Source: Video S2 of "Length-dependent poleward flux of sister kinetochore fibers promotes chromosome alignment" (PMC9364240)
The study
The authors combine a theoretical model with live imaging of human mitotic spindles to ask how the movement of different classes of microtubules (those ending at kinetochores, and those in the bridging fibers that pass between sister kinetochores) relates to the position of chromosomes on the spindle.

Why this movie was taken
It is the untreated example for their speckle microscopy assay. The cell is a live human hTERT-RPE1 cell (non-cancer, immortalized epithelial line) with no siRNA. CENP-A-GFP (kinetochores) and centrin1-GFP (centrioles, marking the spindle poles) are both shown in red. SiR-tubulin, a microtubule dye used at only 1 nM so that labelling is very sparse, is shown in gray. Single panel, one focal plane; the methods give one image every 5 or 10 s. The printed clock runs from 0 to 510 s. Scale bar 2 µm.

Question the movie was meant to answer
Can individual microtubules be followed inside the spindle with this labelling, and how, if at all, do the gray signals move relative to the kinetochores and the spindle poles?

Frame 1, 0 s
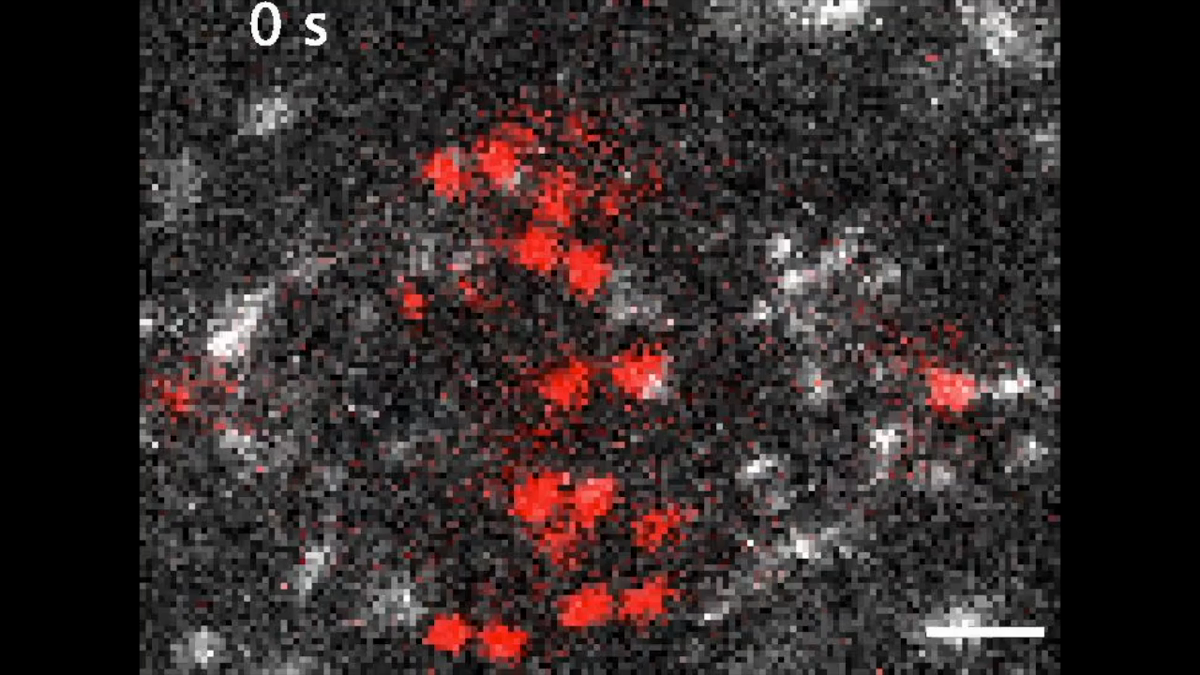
This human RPE1 spindle is a bipolar microtubule array that holds paired chromosomes midway between its two poles. K-fibers end at kinetochores and pull sisters toward opposite poles, while bridging fibers pass between sisters and link the two k-fibers. In human spindles generally, motors slide antiparallel bridging microtubules apart and crosslinkers pass some of that movement to k-fibers. K-fibers can flux poleward without moving their chromosome if they add tubulin at the kinetochore and lose it near the pole. SiR-tubulin binds the microtubule lattice, so at 1 nM it leaves sparse speckles whose displacement should report lattice movement, and a speckle's starting position helps assign it to one fiber class or the other.

The cell is probably in metaphase: CENP-A marks several sister pairs, about 1 µm apart and mostly oriented along the spindle axis, stacked between centrin-marked poles roughly 13 µm apart. The sisters remain paired, so anaphase has not begun. In the central pair, a speckle lies just poleward of one kinetochore, making it a candidate k-fiber mark. Other SiR-tubulin signals form patches and oblique streaks in the spindle halves, some perhaps from several labelled microtubules. A single frame cannot show motion or firmly assign a speckle to a fiber.

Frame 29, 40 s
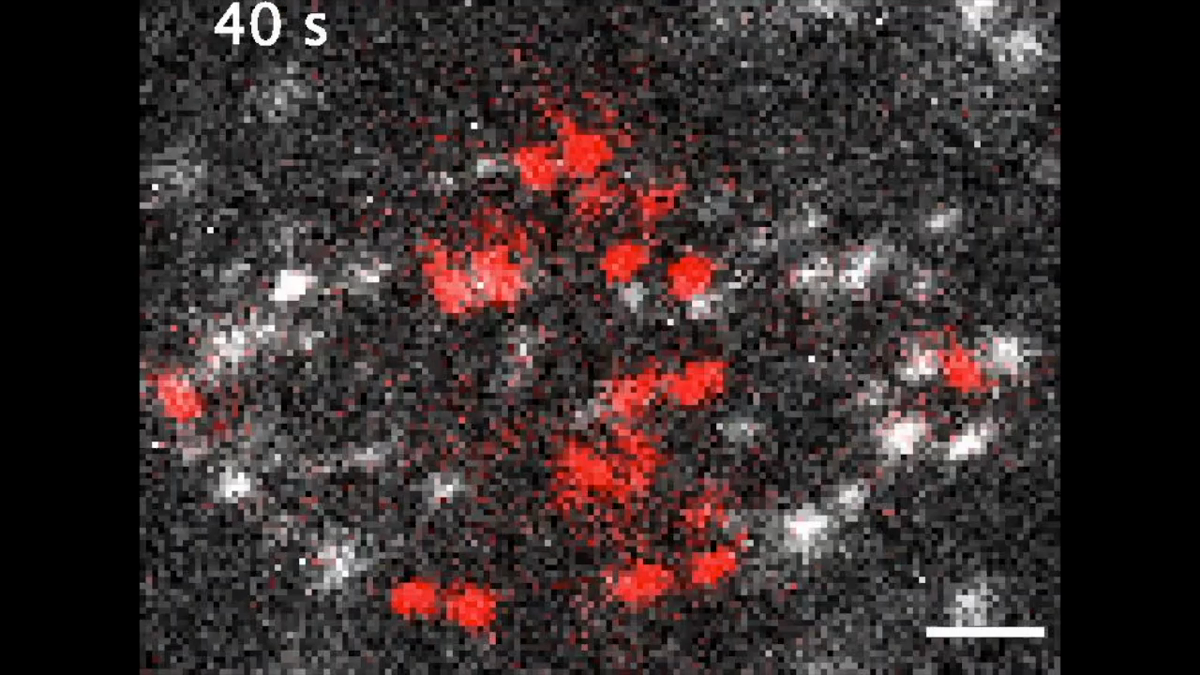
The spindle remains in metaphase while its chromosomes shift along the pole-to-pole axis. The poles stay about 13 µm apart and sister kinetochores remain paired, yet several pairs, including the central one, move about 1 µm or more toward the same pole. One peripheral pair moves about 0.5 µm the other way, so whole-spindle drift is not the main cause. Probably the leading sister's k-fiber shortens as the trailing one lengthens. The shared direction of neighbouring pairs hints at mechanical coupling.

Individual SiR-tubulin speckles are harder to follow. One in the half-spindle opposite the main chromosome shift persists from 10 to 40 s and creeps a few tenths of a micrometre toward its pole. This is compatible with flux, but small and not assignable to a fiber class. The candidate k-fiber mark in the central pair is gone by 10 s, so it cannot report flux. Dye unbinding, microtubule turnover or departure from the focal plane could each remove a speckle.

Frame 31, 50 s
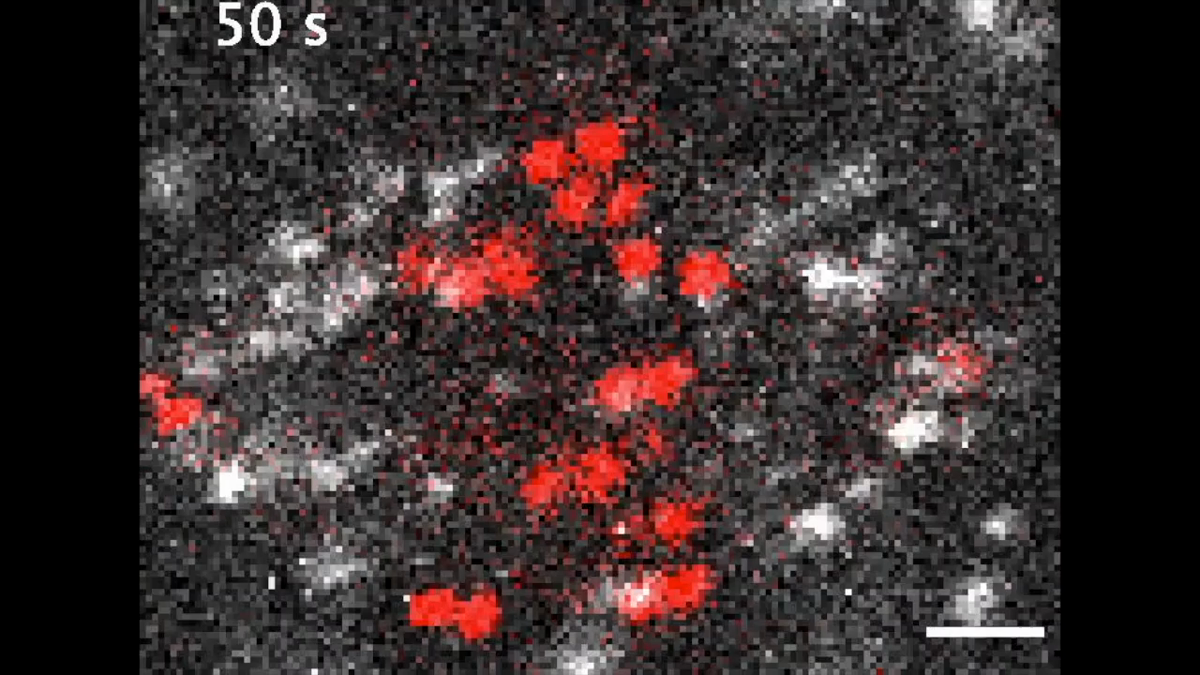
The chromosomes are no longer shifting as a group: in this metaphase spindle the central pair backs away from the pole it had been approaching by about 0.2-0.5 µm, while a neighbouring pair keeps going about 0.2 µm. In the central pair and two peripheral pairs the sisters come closer together, in the central pair from about 1.0 to 0.8 µm. Probably tension across these centromeres drops as the k-fibers switch between growth and shortening, although tilt could also shorten the apparent spacing. Focus has changed too: one centrosome now shows two centrin spots and the other dims.

In the half-spindle toward which the chromosomes had shifted, two neighbouring SiR-tubulin speckles keep their arrangement and both move about 0.2 µm poleward along their fiber. That suggests lattice sliding, but one step is close to localization error. A new speckle overlaps the poleward side of a peripheral kinetochore, a fresh k-fiber candidate.

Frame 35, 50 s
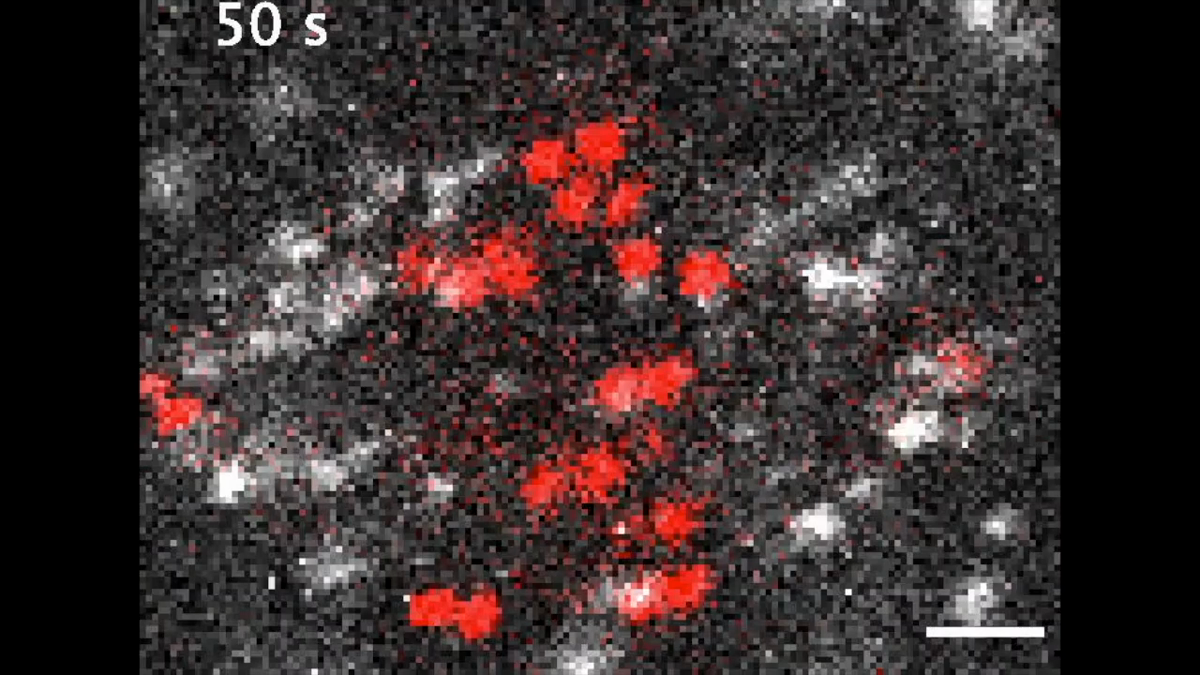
No new moment in the spindle's life has been sampled here: the clock still reads 50 s, and every kinetochore, centrin spot and SiR-tubulin speckle is unchanged down to the background noise, so this is the same exposure held on screen. The stillness therefore does not mean that flux or chromosome movement has paused. It also cannot show how precisely a speckle can be located, because that would need independent exposures.

The metaphase reading stands, with sisters still paired. The possible poleward step of the two neighbouring speckles and the reduced spacing within the central pair remain single-interval observations. If the speckles ride a sliding lattice, they should keep moving poleward in the next new exposure, even if nearby kinetochores move differently. If the step was localization error, it should not accumulate.

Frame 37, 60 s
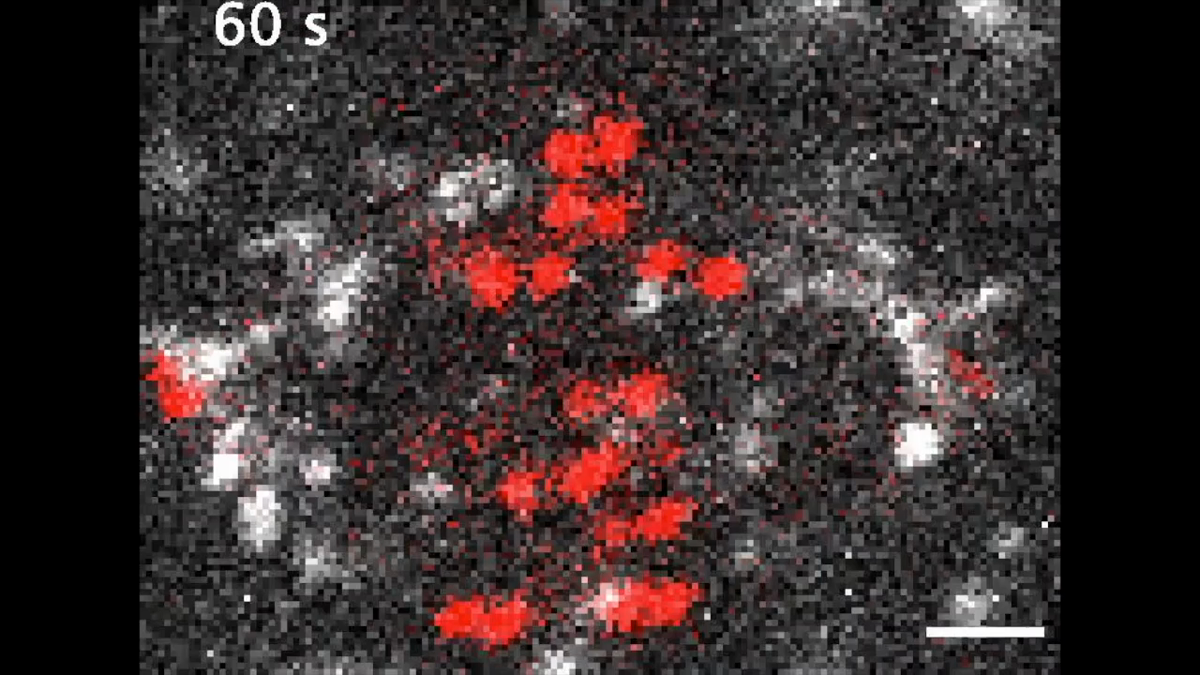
The metaphase chromosomes are now moving in different directions rather than as a group, as expected if each pair's k-fibers grow and shorten partly independently. The central pair backs off by about another 0.5 µm, so its reversal holds up. Two pairs displaced toward the opposite pole move 0.4-0.6 µm back toward the equator, while another equatorial pair drifts about 0.3 µm away from it. The poles shift less, so drift cannot explain opposite motions. Central sister spacing partly recovers, to about 0.9 µm, perhaps as tension returns.

The test of the two neighbouring SiR-tubulin speckles fails: I cannot confidently re-identify either, so their sliding remains unproven. The candidate k-fiber mark on the peripheral kinetochore persists, moving about 0.3 µm poleward while its pair moves about 0.2 µm the same way. That fits k-fiber flux, but also a lattice simply carried with its chromosome. In that half-spindle, two probable speckle matches also creep about 0.2 µm poleward, away from chromosomes returning to the equator.

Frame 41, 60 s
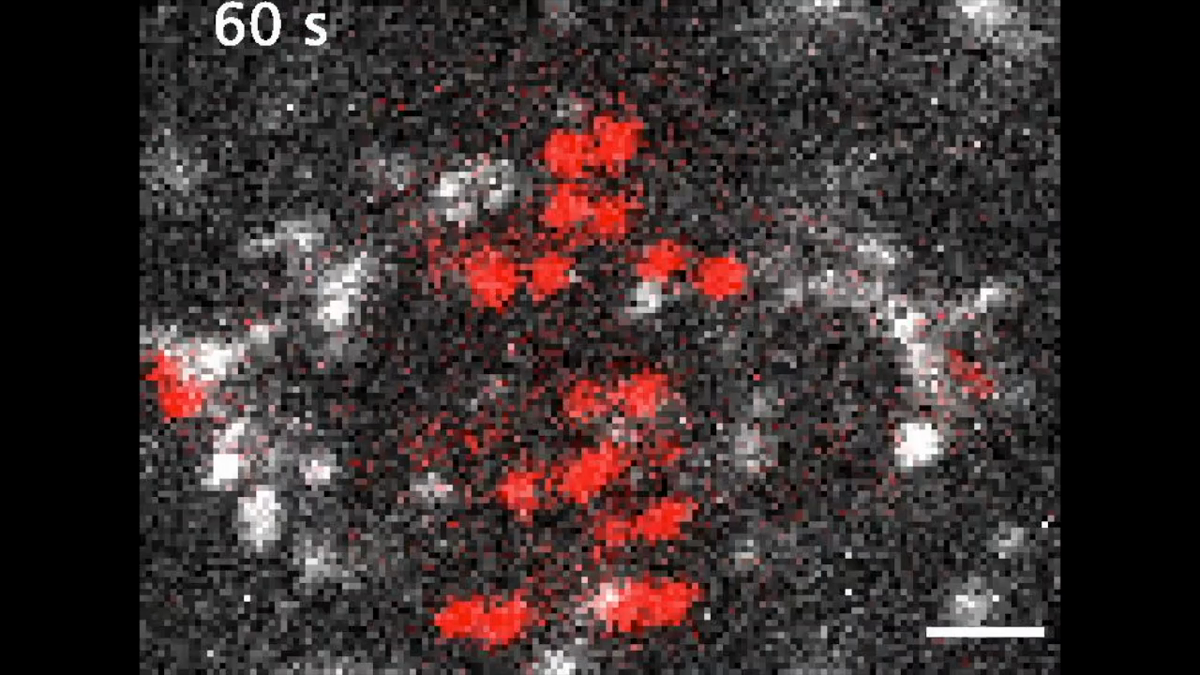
The spindle has not been sampled at a new time: the clock still reads 60 s, and the CENP-A, centrin and SiR-tubulin signals repeat down to the background noise. This is the same exposure held on screen, so its stillness is not a pause in chromosome movement or flux. The sisters are still paired, and the metaphase reading stands.

The held exposure does show how hard fiber assignment is. One compact SiR-tubulin speckle sits near an equatorial pair, but about 0.6 µm to the side of its nearer kinetochore and slightly poleward of it. It could mark a bridging fiber, or another microtubule passing nearby.

The k-fiber candidate on the peripheral pair needs another new exposure. If its lattice fluxes, the mark should separate from its kinetochore toward the pole. If the lattice is only carried along with the chromosome, their spacing should stay constant.

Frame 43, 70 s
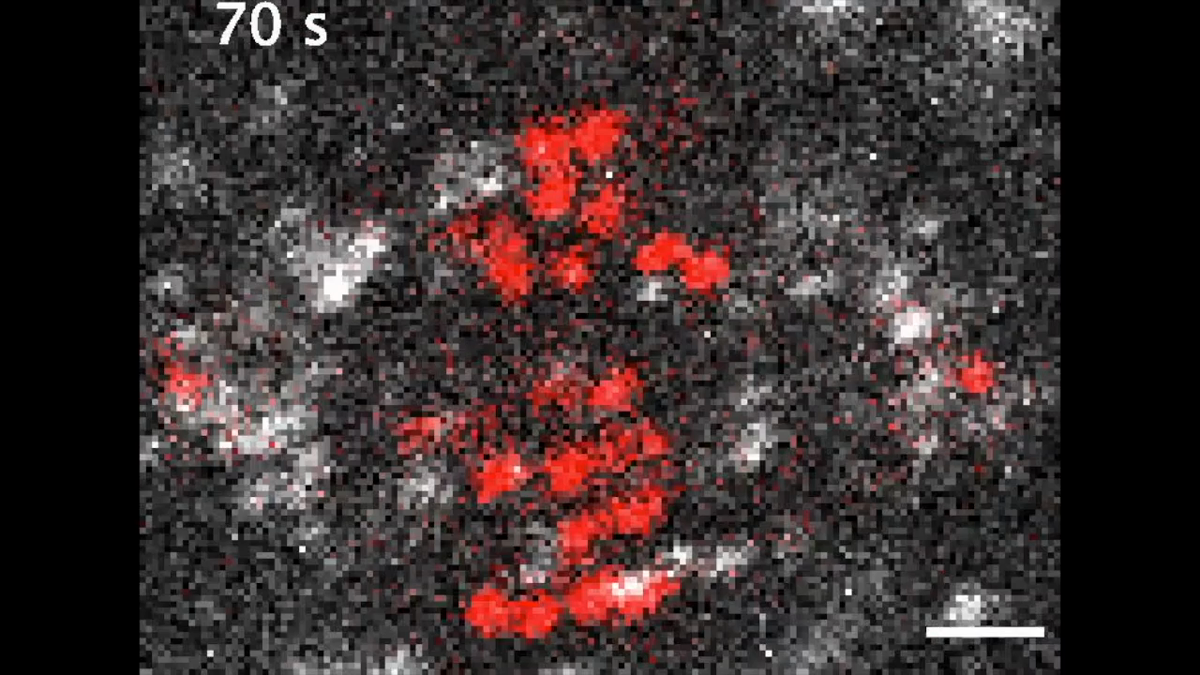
The metaphase plate is tightening: most chromosomes move back toward the spindle equator, which probably reflects centering forces acting on both k-fibers of each pair. Two pairs displaced toward one pole return by about 0.3-0.5 µm, while most others move about as far the opposite way; at least one overshoots the equator. The poles stay nearly fixed, so spindle drift does not explain this convergence. Sisters remain paired, although one equatorial pair closes from about 1.0 to 0.8 µm, perhaps from reduced tension or tilt.

The k-fiber test remains unresolved because its SiR-tubulin mark is no longer on the poleward side of the peripheral kinetochore. A signal now overlaps that pair nearer the other sister, with a broken streak toward the opposite pole. Treating them as one mark requires about 1 µm relative movement in 10 s, so a newly visible k-fiber or bridging microtubule is likelier. The speckle beside the equatorial pair persists but shifts only about 0.1 µm, showing no clear flux.

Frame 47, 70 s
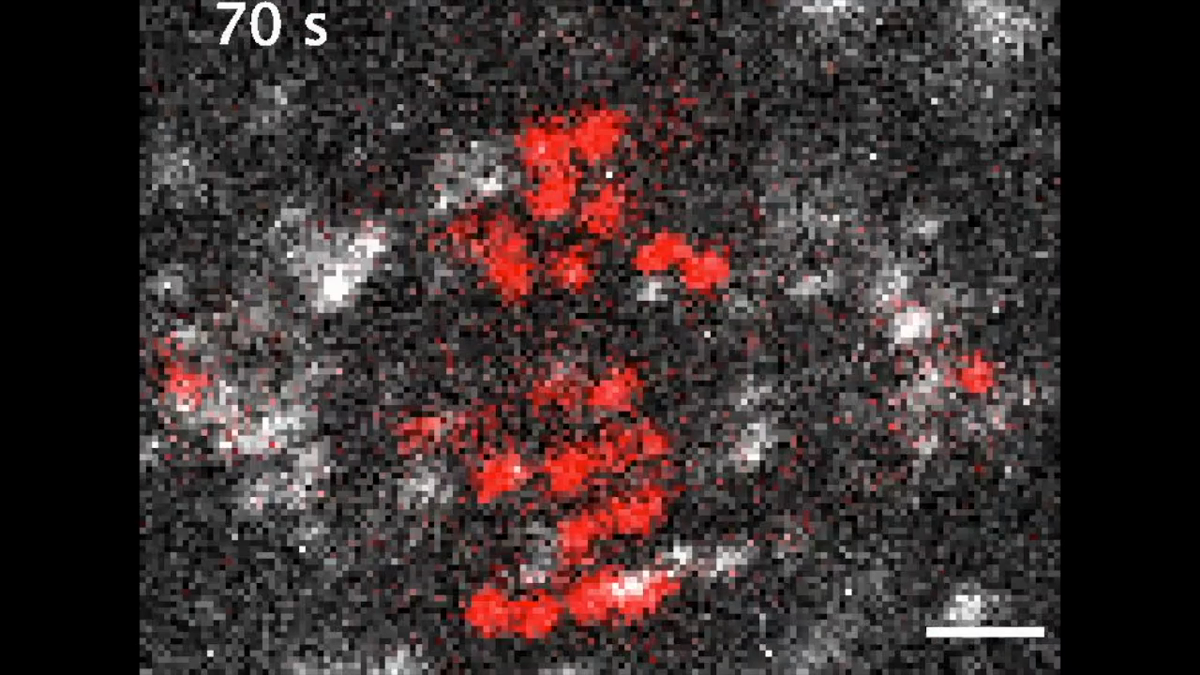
The spindle has not been sampled at a new time: the clock still reads 70 s, and the CENP-A, centrin and SiR-tubulin signals match down to the background noise. This stillness is one exposure held on screen, so it does not mean that chromosome centering or flux has stopped. The sisters remain paired in metaphase.

The peripheral pair does offer a clue about fiber class. Its SiR-tubulin signal starts between the sisters, overlaps the one facing the opposite pole, and continues as a broken streak about 2-3 µm toward that pole. A k-fiber should end at its kinetochore, so signal reaching between sisters leans toward a bridging microtubule, although blur or a fiber crossing just above or below could produce the same overlap. If the lattice slides, its bright patches should shift along the streak relative to both kinetochores in the next new exposure.

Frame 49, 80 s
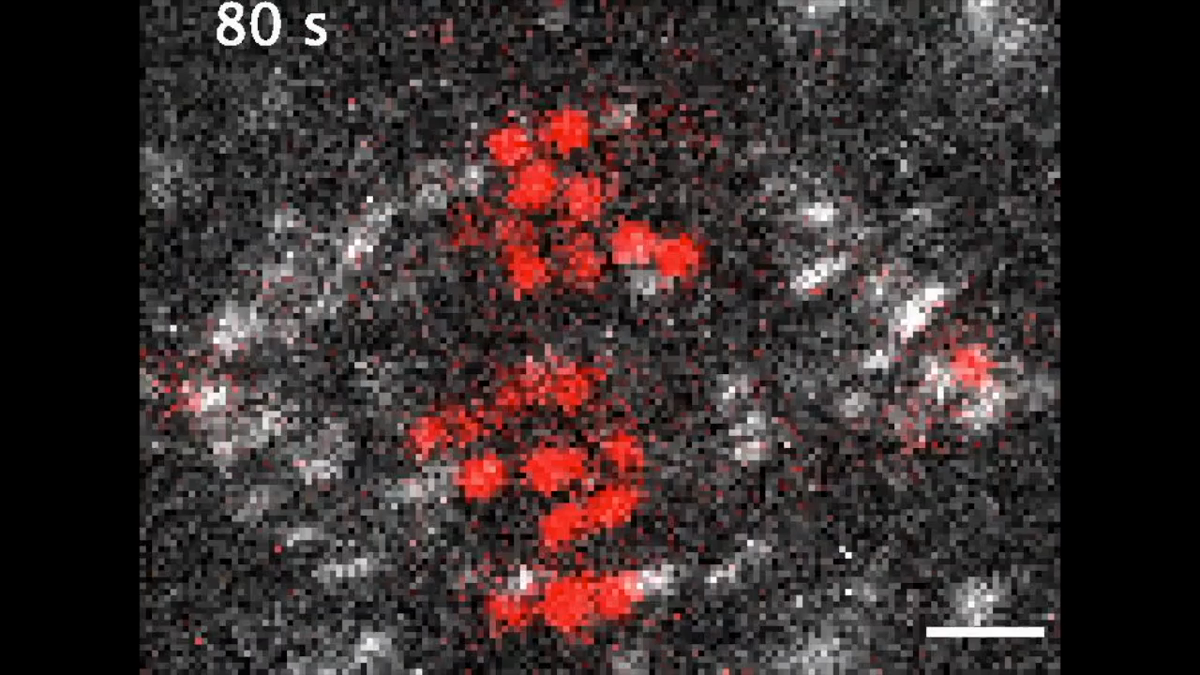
The chromosomes are sliding along the metaphase spindle as a loosely coupled group again: most pairs move 0.3-0.7 µm toward the same pole, while at least one moves about 0.3 µm the other way. Several pairs now go past the equator, so centering alone, my 70 s reading, does not explain this motion; k-fiber length changes and coupling between neighbours probably both contribute. The poles move much less and sisters stay paired.

The SiR-tubulin speckle beside one pair gives the clearest clue. Its pair moves about 0.5 µm toward the equator, but the speckle moves only 0.1-0.15 µm, so it now lies alongside the gap between the sisters instead of slightly poleward of the nearer one. A mark on that sister's k-fiber should stay poleward of it, so a bridging or unrelated passing microtubule is likelier.

The peripheral streak is ambiguous: its inner patch may have moved about 0.3 µm poleward against its kinetochore, but alternative patch matches allow no flux.

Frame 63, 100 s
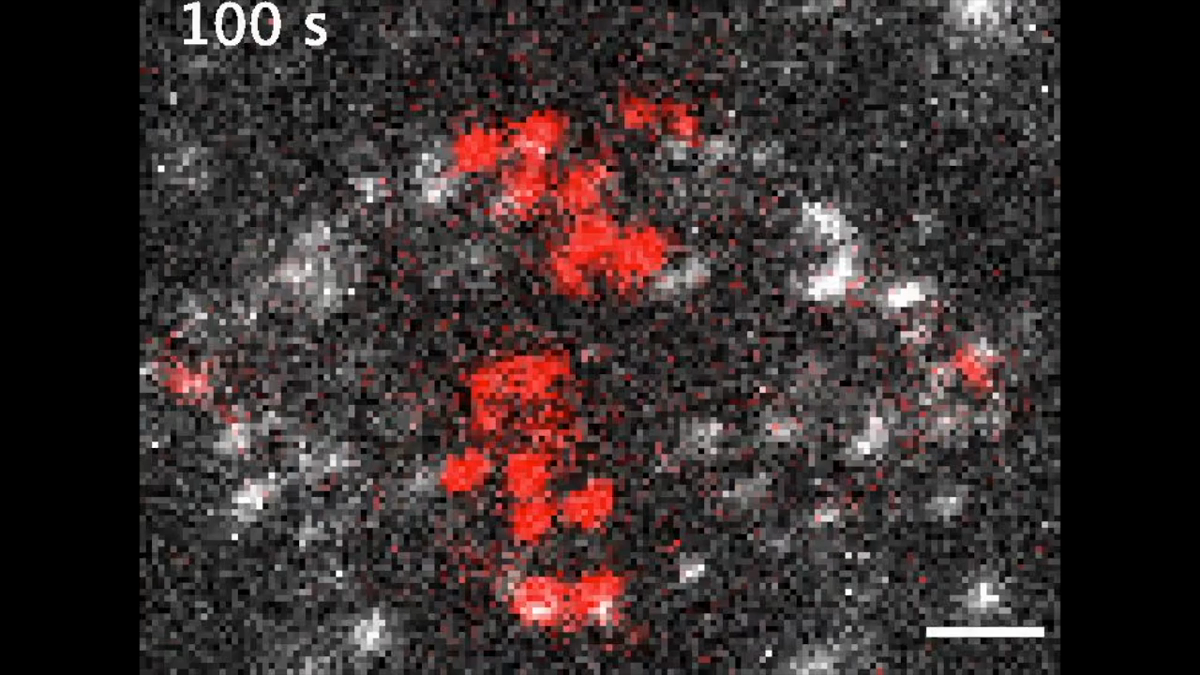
One microtubule lattice appears to slide poleward past a displaced sister pair, independently of it. The SiR-tubulin speckle that lay alongside the gap between these sisters at 80 s creeps about 0.5-0.6 µm over 20 s toward the nearer pole, while the pair moves about 0.6 µm the opposite way, so it passes from between the sisters to beyond the poleward one. It stays over 1 µm to one side of the equator, so it does not cross the midzone. The passed pair's k-fiber is unlikely, but a bridging fiber is not the only option: another pair is advancing from the opposite half, about 0.7 µm in 20 s, and now overlaps the first. The speckle has been ahead of its leading kinetochore, so it could mark that k-fiber, now being shortened.

A tentative match on the peripheral streak, its inner patch, also moves about 0.7 µm poleward as its pair recedes. Brighter patches nearer that pole barely shift, so not every signal reports flux.

Most other chromosomes still drift together toward the opposite pole. In two pairs the leading sister moves first, stretching the centromere from about 0.8 to 1.0 µm before the trailing sister follows. Probably the leading k-fiber pulls while the trailing one resists.

